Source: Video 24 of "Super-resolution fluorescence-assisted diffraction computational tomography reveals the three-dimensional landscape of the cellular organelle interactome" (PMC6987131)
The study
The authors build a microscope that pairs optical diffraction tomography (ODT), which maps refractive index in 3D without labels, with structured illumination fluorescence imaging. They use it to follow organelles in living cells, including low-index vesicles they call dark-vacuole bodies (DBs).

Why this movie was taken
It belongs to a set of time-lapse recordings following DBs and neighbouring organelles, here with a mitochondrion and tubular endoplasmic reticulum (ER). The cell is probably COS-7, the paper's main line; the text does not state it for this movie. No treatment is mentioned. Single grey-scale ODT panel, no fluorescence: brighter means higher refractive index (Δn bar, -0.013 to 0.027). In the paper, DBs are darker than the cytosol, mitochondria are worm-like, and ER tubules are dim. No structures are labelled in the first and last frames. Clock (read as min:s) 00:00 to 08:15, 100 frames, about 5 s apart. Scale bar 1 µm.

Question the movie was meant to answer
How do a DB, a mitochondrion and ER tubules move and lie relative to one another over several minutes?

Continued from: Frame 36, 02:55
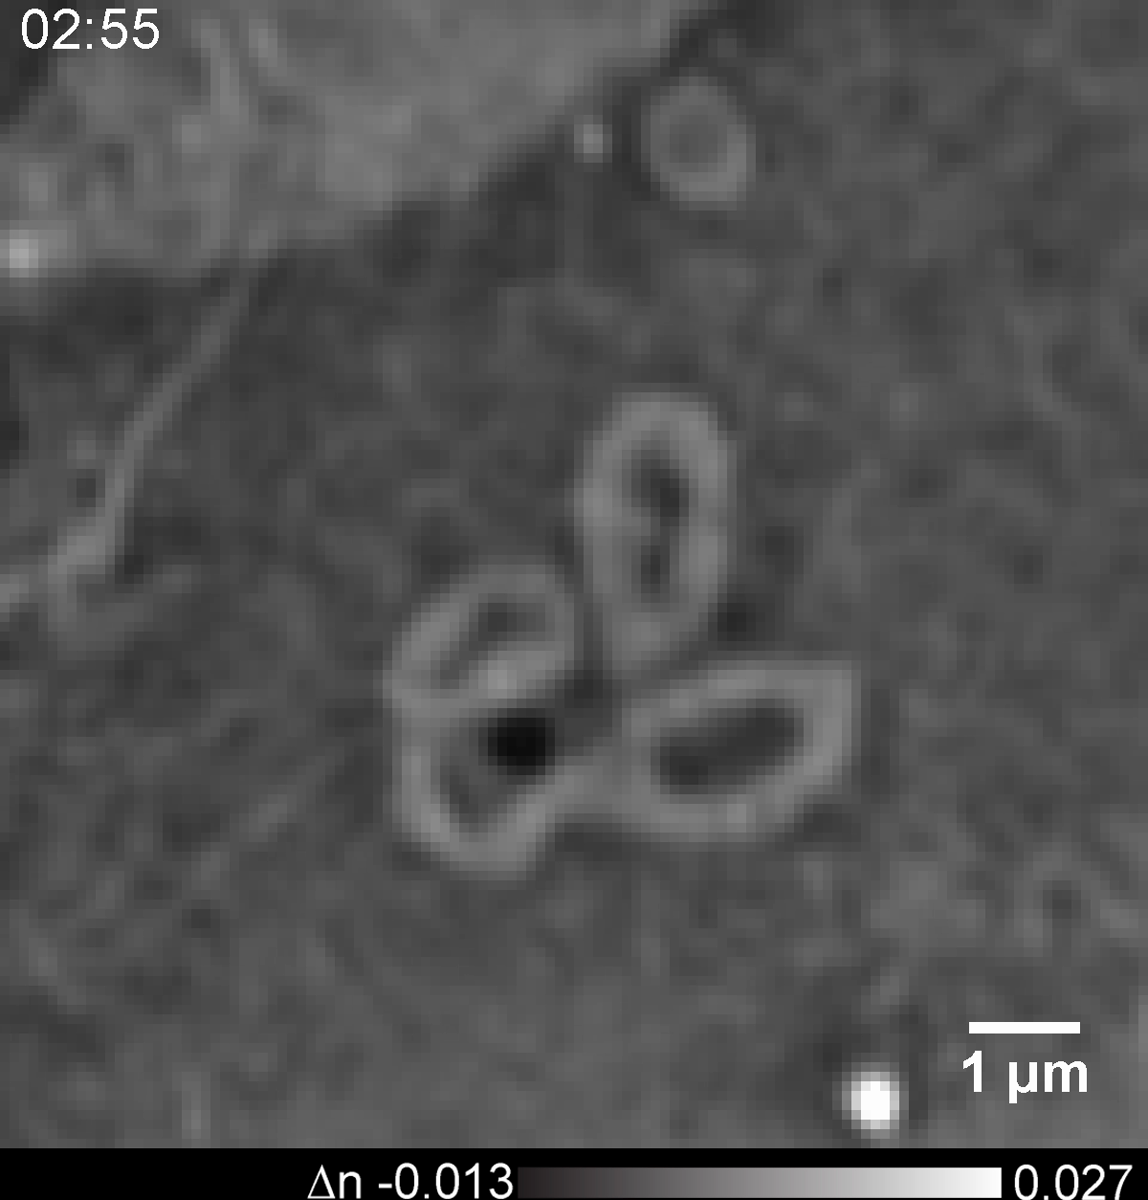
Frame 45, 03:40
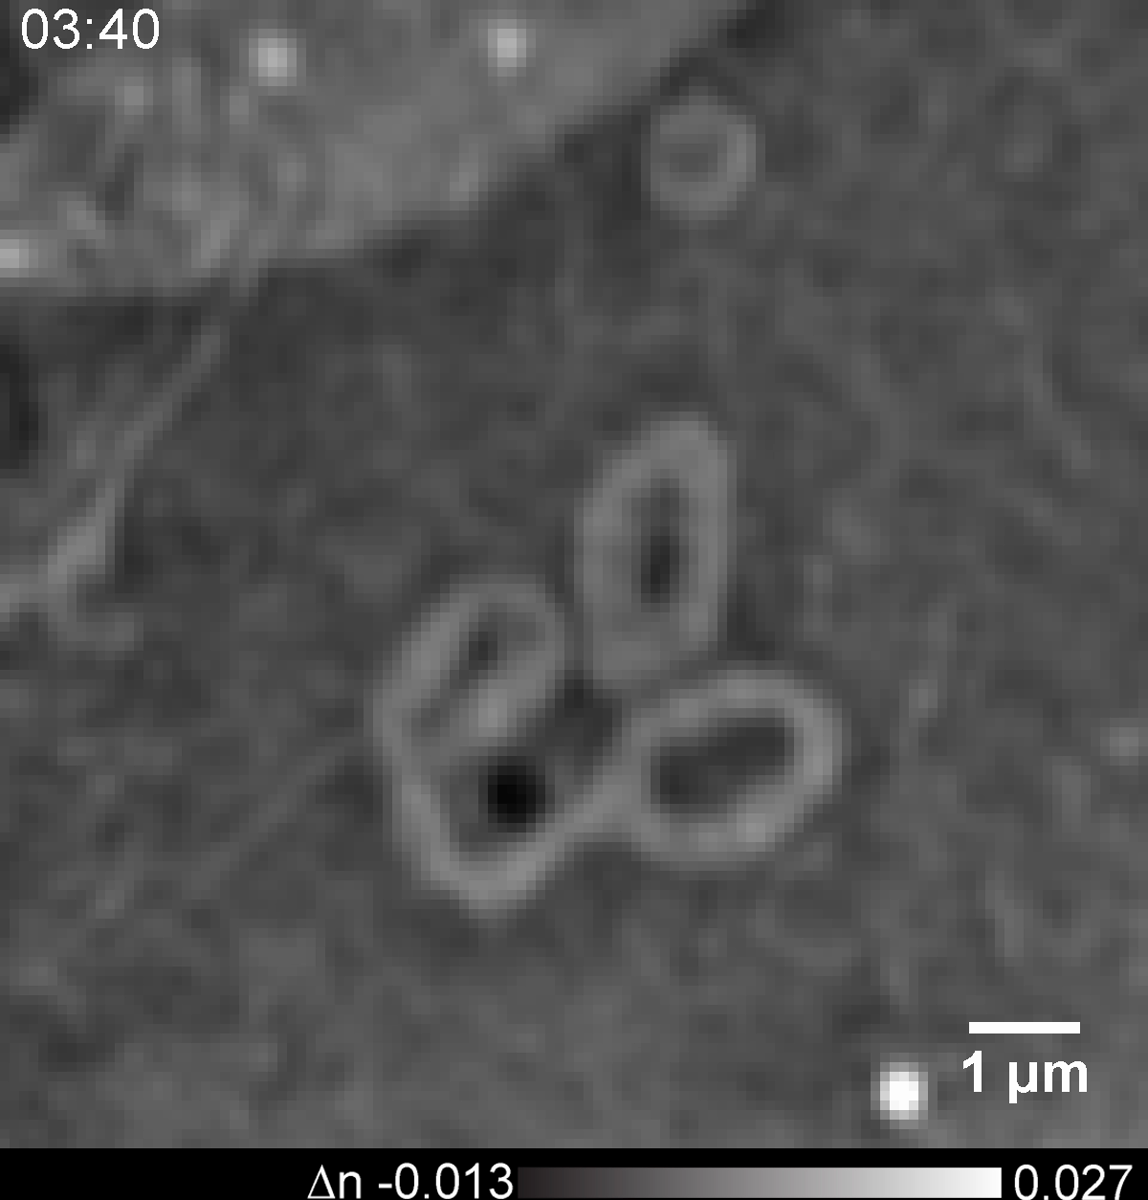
The mitochondrion's larger loop gives up its load while tension returns to the U-shaped bend. The loop's drawn-out outer corner shrinks by 03:10 and is gone by 03:20, leaving a smooth oval that persists, as expected of an elastic tube once a local pull lets go. The bend lengthens by 03:20, briefly rounds, then sharpens to a point by 03:40.

The DB leaves the smaller loop, steps about 0.3 µm toward the outer arm between 03:20 and 03:25, then advances with the bend. Over the whole interval it moves roughly 0.45 µm in the direction of the closed end, but that end moves out by nearly as much, so the distance between them hardly shortens. That sideways step followed by shared advance again fits caging or a slack tether.

The separate elongated mitochondrion sends up a thin spike at 03:05 to 03:10, lost by 03:15; brief motor pulling or a passing ER tubule could explain it. The brightest granule jiggles without net progress, while the small traveller enters the denser region, covering about 0.7 µm between 03:20 and 03:25.

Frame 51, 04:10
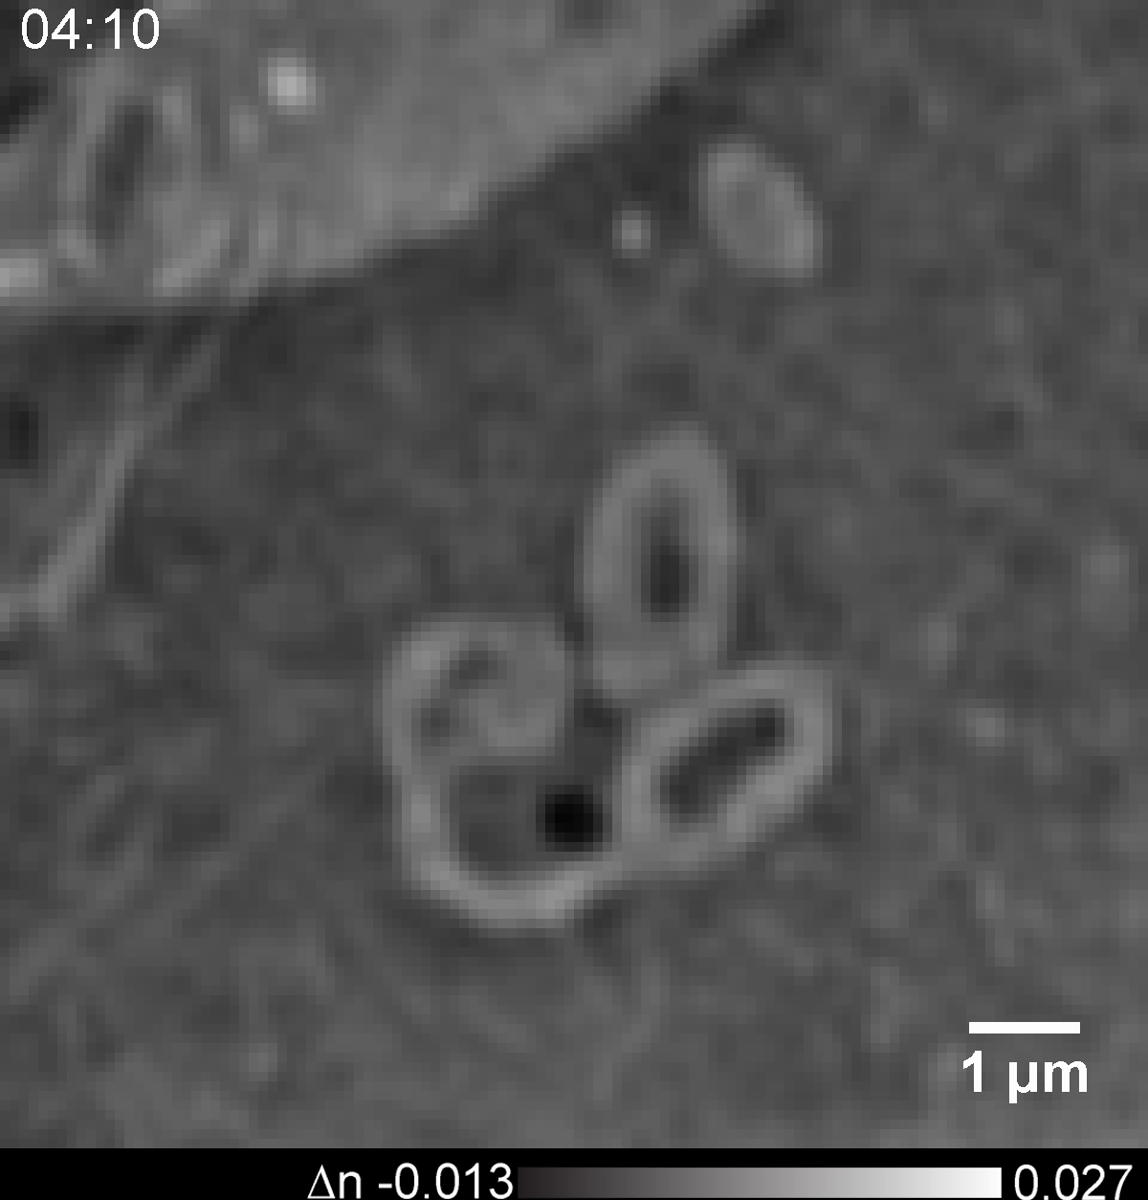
The pull on the mitochondrion shifts from the tip of the bend to its outer arm, and the DB does not follow. By 03:55 that arm is drawn into a sharp corner, still spiked at 04:00, then it recoils into a broad, rounded U. The corner points toward the region of the faint outer strand, so brief ER traction becomes plausible again, though a motor could do the same. Meanwhile the DB moves away from the corner, wavers, and ends about 0.55 µm nearer the larger loop, which has narrowed. This argues against a tether at that corner and favours caging.

The smaller loop now looks like a hook with an inturned tip; it may be a coiled end rather than a closed ring.

Near the denser region, a granule leaves, probably the one next to the ring-like body by 04:05. That body then shifts about 0.6 µm in 5 s and becomes a filled oval, suggesting a shared track or jostling; tilting could explain its lost centre. The brightest granule disappears by 03:50, out of field or focus.

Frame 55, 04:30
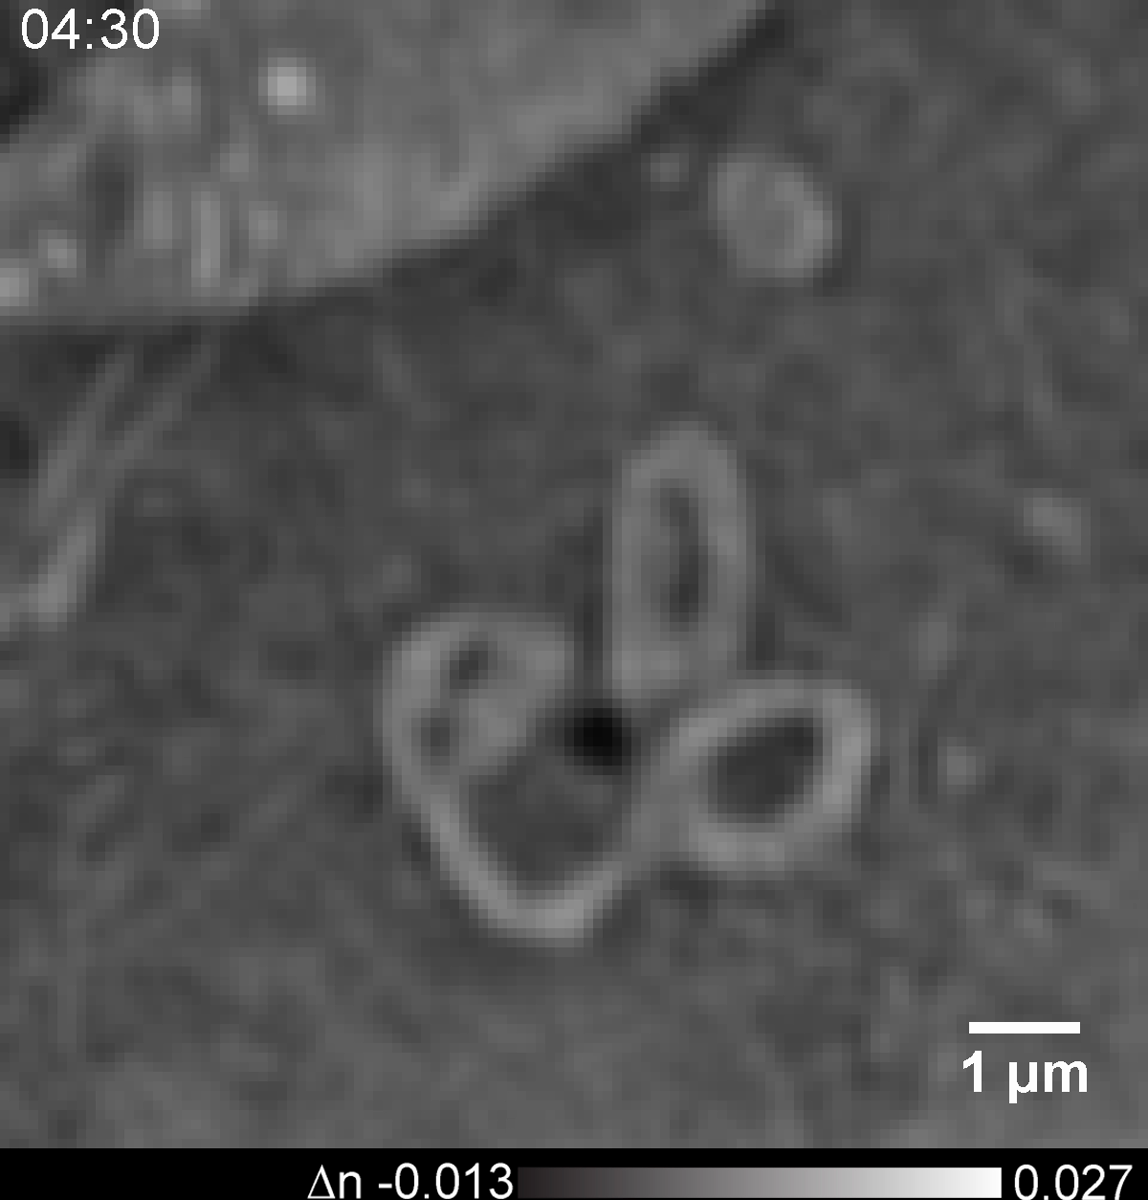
The DB leaves the hollow of the U as the U's bend stretches the other way, the clearest separation of the two so far. It advances about 0.8 µm in steps of 0.2 to 0.35 µm, ending in the gap between the coiled smaller loop, the separate elongated mitochondrion and the neck. The bend develops a corner on its neck side by 04:15, then tapers outward by 04:30, so the distance from DB to closed end nearly doubles. This rules against a short, fixed tether to the bend and suggests that any cage is open on this side.

Meanwhile the larger loop widens from a slot to an oval and its far edge moves out about 0.4 µm, while the coil's inner edge flattens. These shifts enlarge the gap; cytoplasmic flow or a motor could then carry the DB in. No ER strand visibly leads it.

The granule beside the former ring-like body holds until 04:25, then jumps about 0.7 µm while the body barely shifts, weakening the idea that they move together.

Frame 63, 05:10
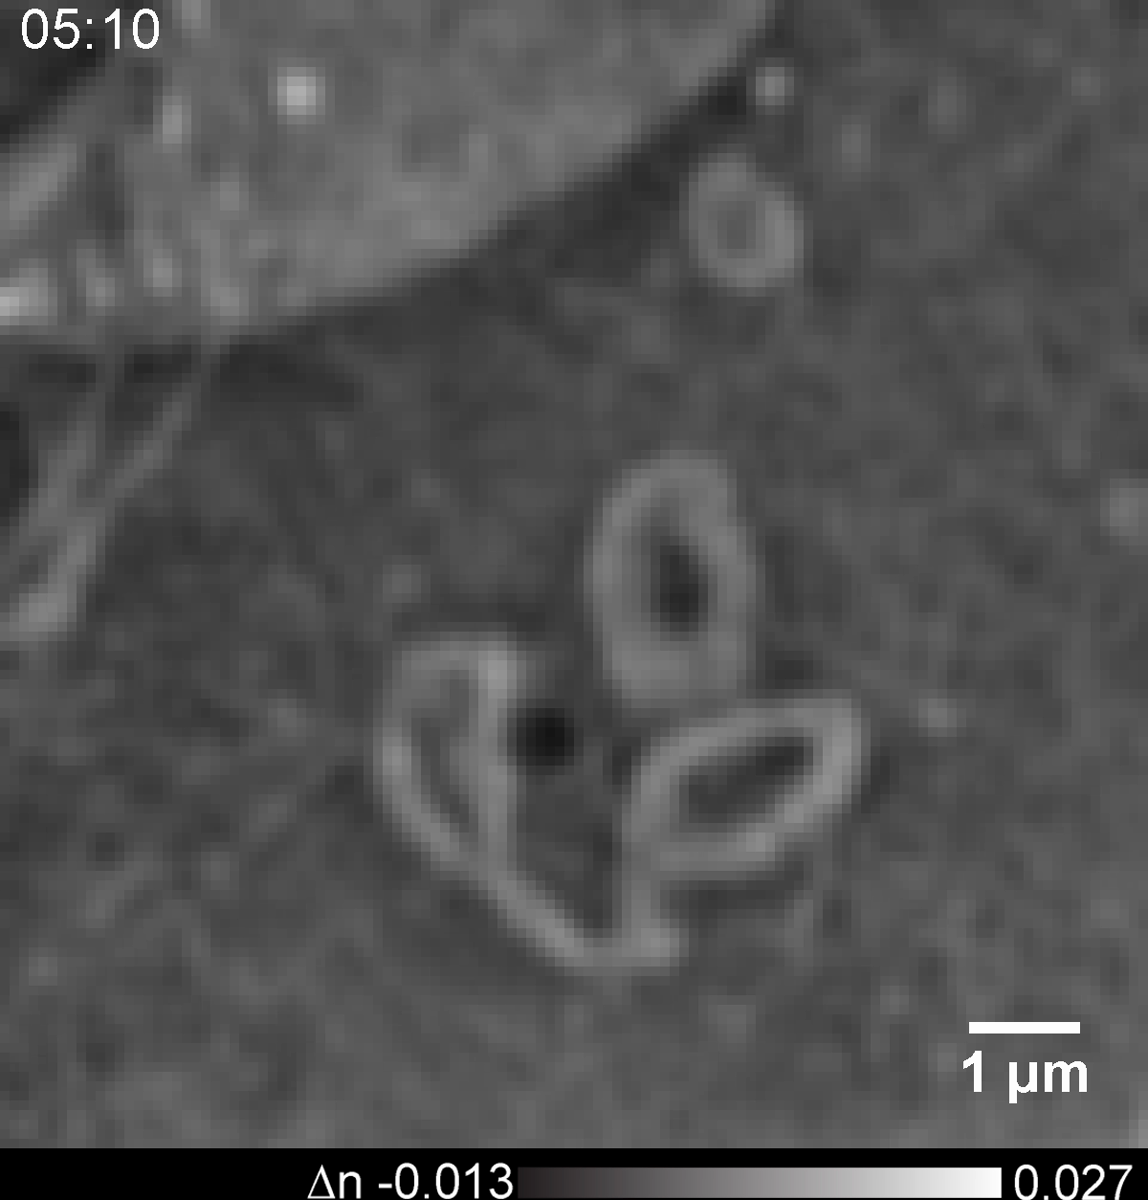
The mitochondrion passes from a relaxed state to a new pull at the neck-side corner of its bend, while the DB stays near the opening of the U. The bend is rounded until 04:50, squares off by 04:55, then sharpens, and by 05:10 a short stub projects past the corner. A motor or ER contact gripping that point would explain it, though no strand is visible there. As the bend sharpens, the larger loop narrows and tilts, and the smaller loop's inner side straightens until it meets the outer arm. This fits an inturned end stretched alongside the arm, but contact, overlap and fusion look alike here.

The DB reaches the tip of the separate elongated mitochondrion by 04:35, pauses there until 04:45, then drifts back. From 04:55 it swings to and fro by 0.3 to 0.4 µm between the larger loop's side and the smaller loop, ending beside the smaller loop. Brief stays beside changing neighbours favour loose confinement, even at the open side.

The elongated mitochondrion becomes shorter and broader, perhaps as its own tension falls. The ring-like body's darker, lower-index centre returns, supporting tilting or refocusing earlier.

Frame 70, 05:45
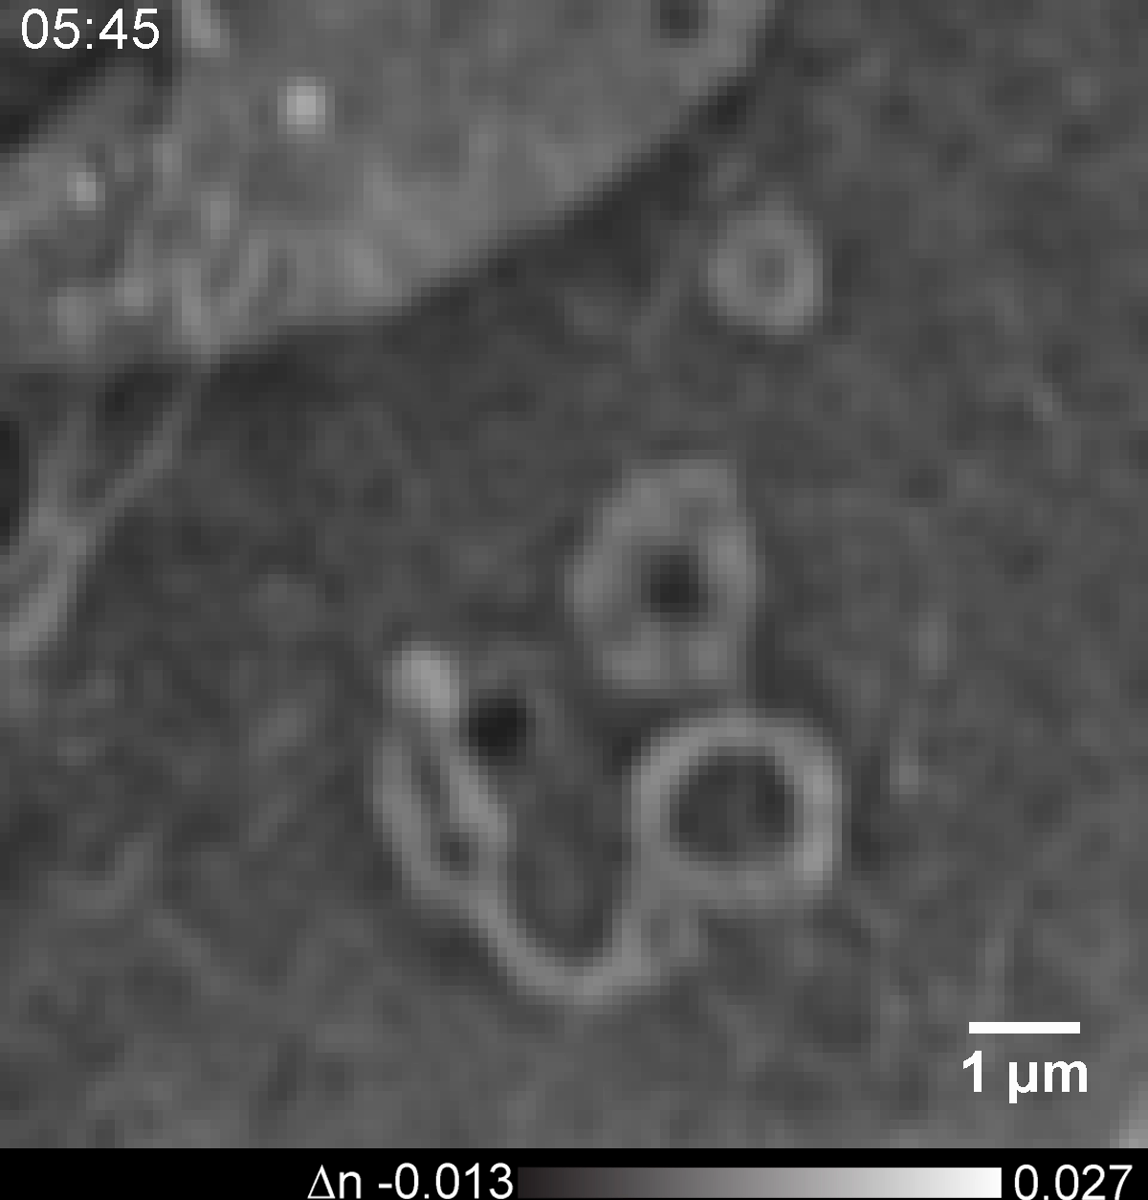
The mitochondrion is pulled again at the same corner of its bend, then releases most of its tension. The stub there shrinks by 05:20, but a thin process about 1 µm long extends from that corner by 05:30, shortens to a stub with a denser end by 05:35 to 05:40 and is nearly gone by 05:45. The larger loop, narrow at 05:30, springs into a near-circle over those same 15 s as the bend becomes a smooth U. The shared timing fits one load being let go. The process could be a mitochondrial tubule retracting or an ER tubule letting go; a separate faint strand farther out is probably ER.

The smaller loop narrows into a slot between parallel arms, with a dense knob at its tip. Tight folding or overlap would explain the knob's higher index. The DB moves about 0.35 µm toward that tip by 05:15 and then stays beside it, drifting slightly as the knob shifts. This is a longer stay with one neighbour than most, so a temporary contact is possible, though confinement still fits. Its low-index contrast weakens while the mitochondrion's does not, so it has probably shifted out of the focal plane or shrunk a little.

The separate elongated mitochondrion again broadens around a smaller gap. The granule returns to the ring-like body's edge by 05:40 as that body moves about 0.4 µm, reviving jostling as an explanation.

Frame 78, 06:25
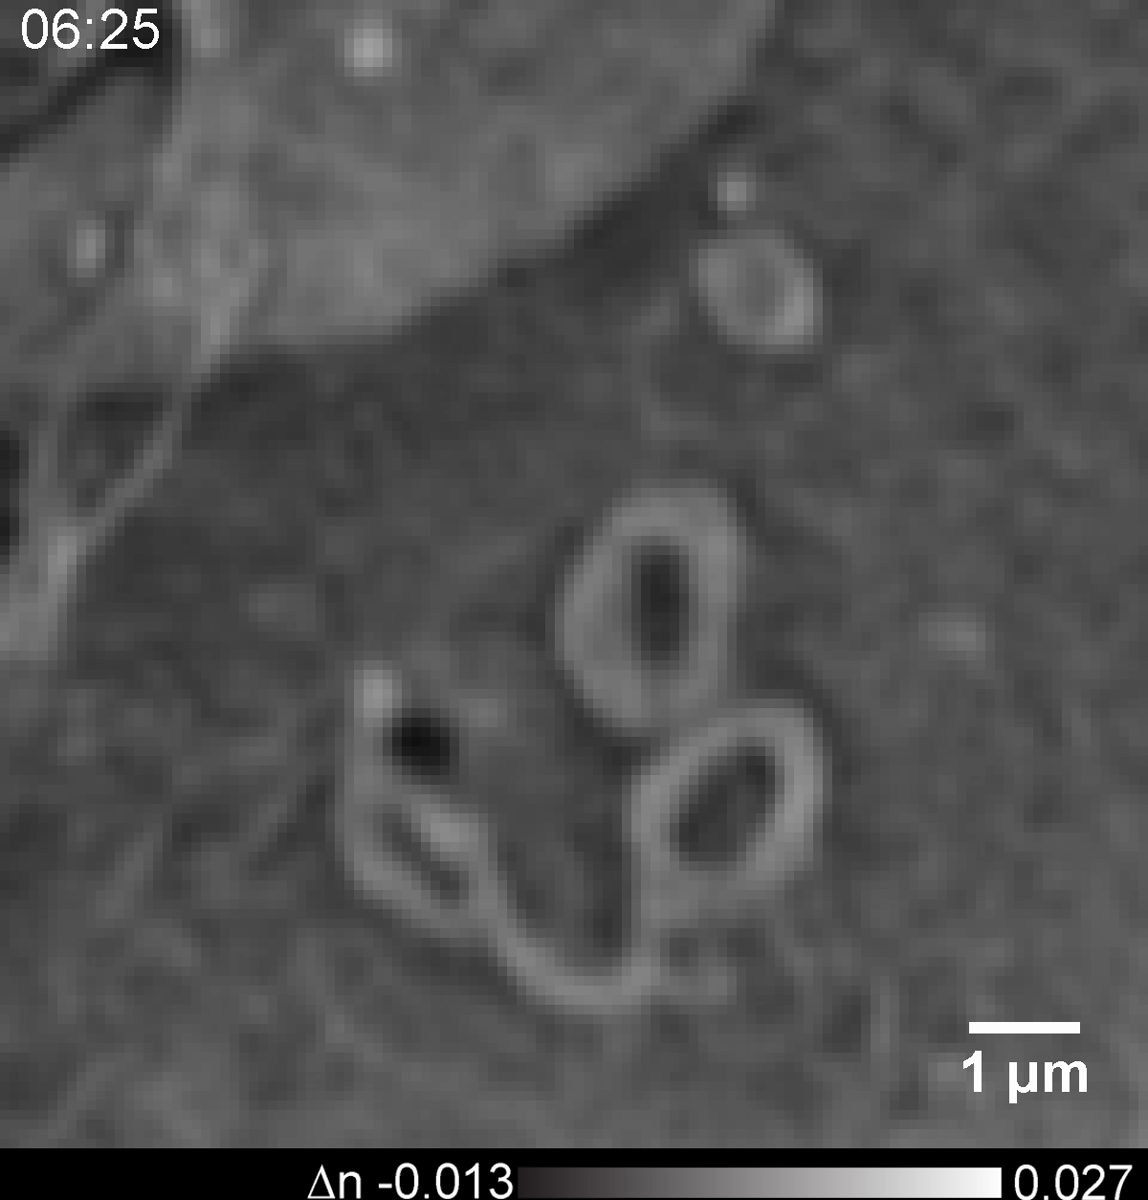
The DB and the tip of the mitochondrion's smaller loop now travel together, out and partly back, so a temporary contact there looks more likely. The dense knob moves outward from the U, mostly after 06:00, and the DB goes the same way by about 1 µm up to 06:20, staying close beside it. Between 06:15 and 06:25 the knob slides back toward the loop's base by about 0.5 µm and the DB by a similar amount. The loop's inner arm draws away from the knob, leaving it on a thin stalk by 06:10, and the DB settles into the notch between them. The notch could also simply be trapping it. The knob dims as the arm separates, supporting earlier overlap over a permanently denser tip.

At the neck-side corner of the bend, a thin process reappears by 05:55, shortens by 06:00 and persists as a stub while that corner squares off. Reuse of this pulling site suggests a recurrent ER contact, though a mitochondrial branch is possible. The larger loop becomes a tilted oval in the same 5 s as the process returns, consistent with renewed load.

The separate elongated mitochondrion reopens its gap, showing its broadening was reversible. The granule stays beside the ring-like body from 05:50, which favours a lasting association over chance passage.

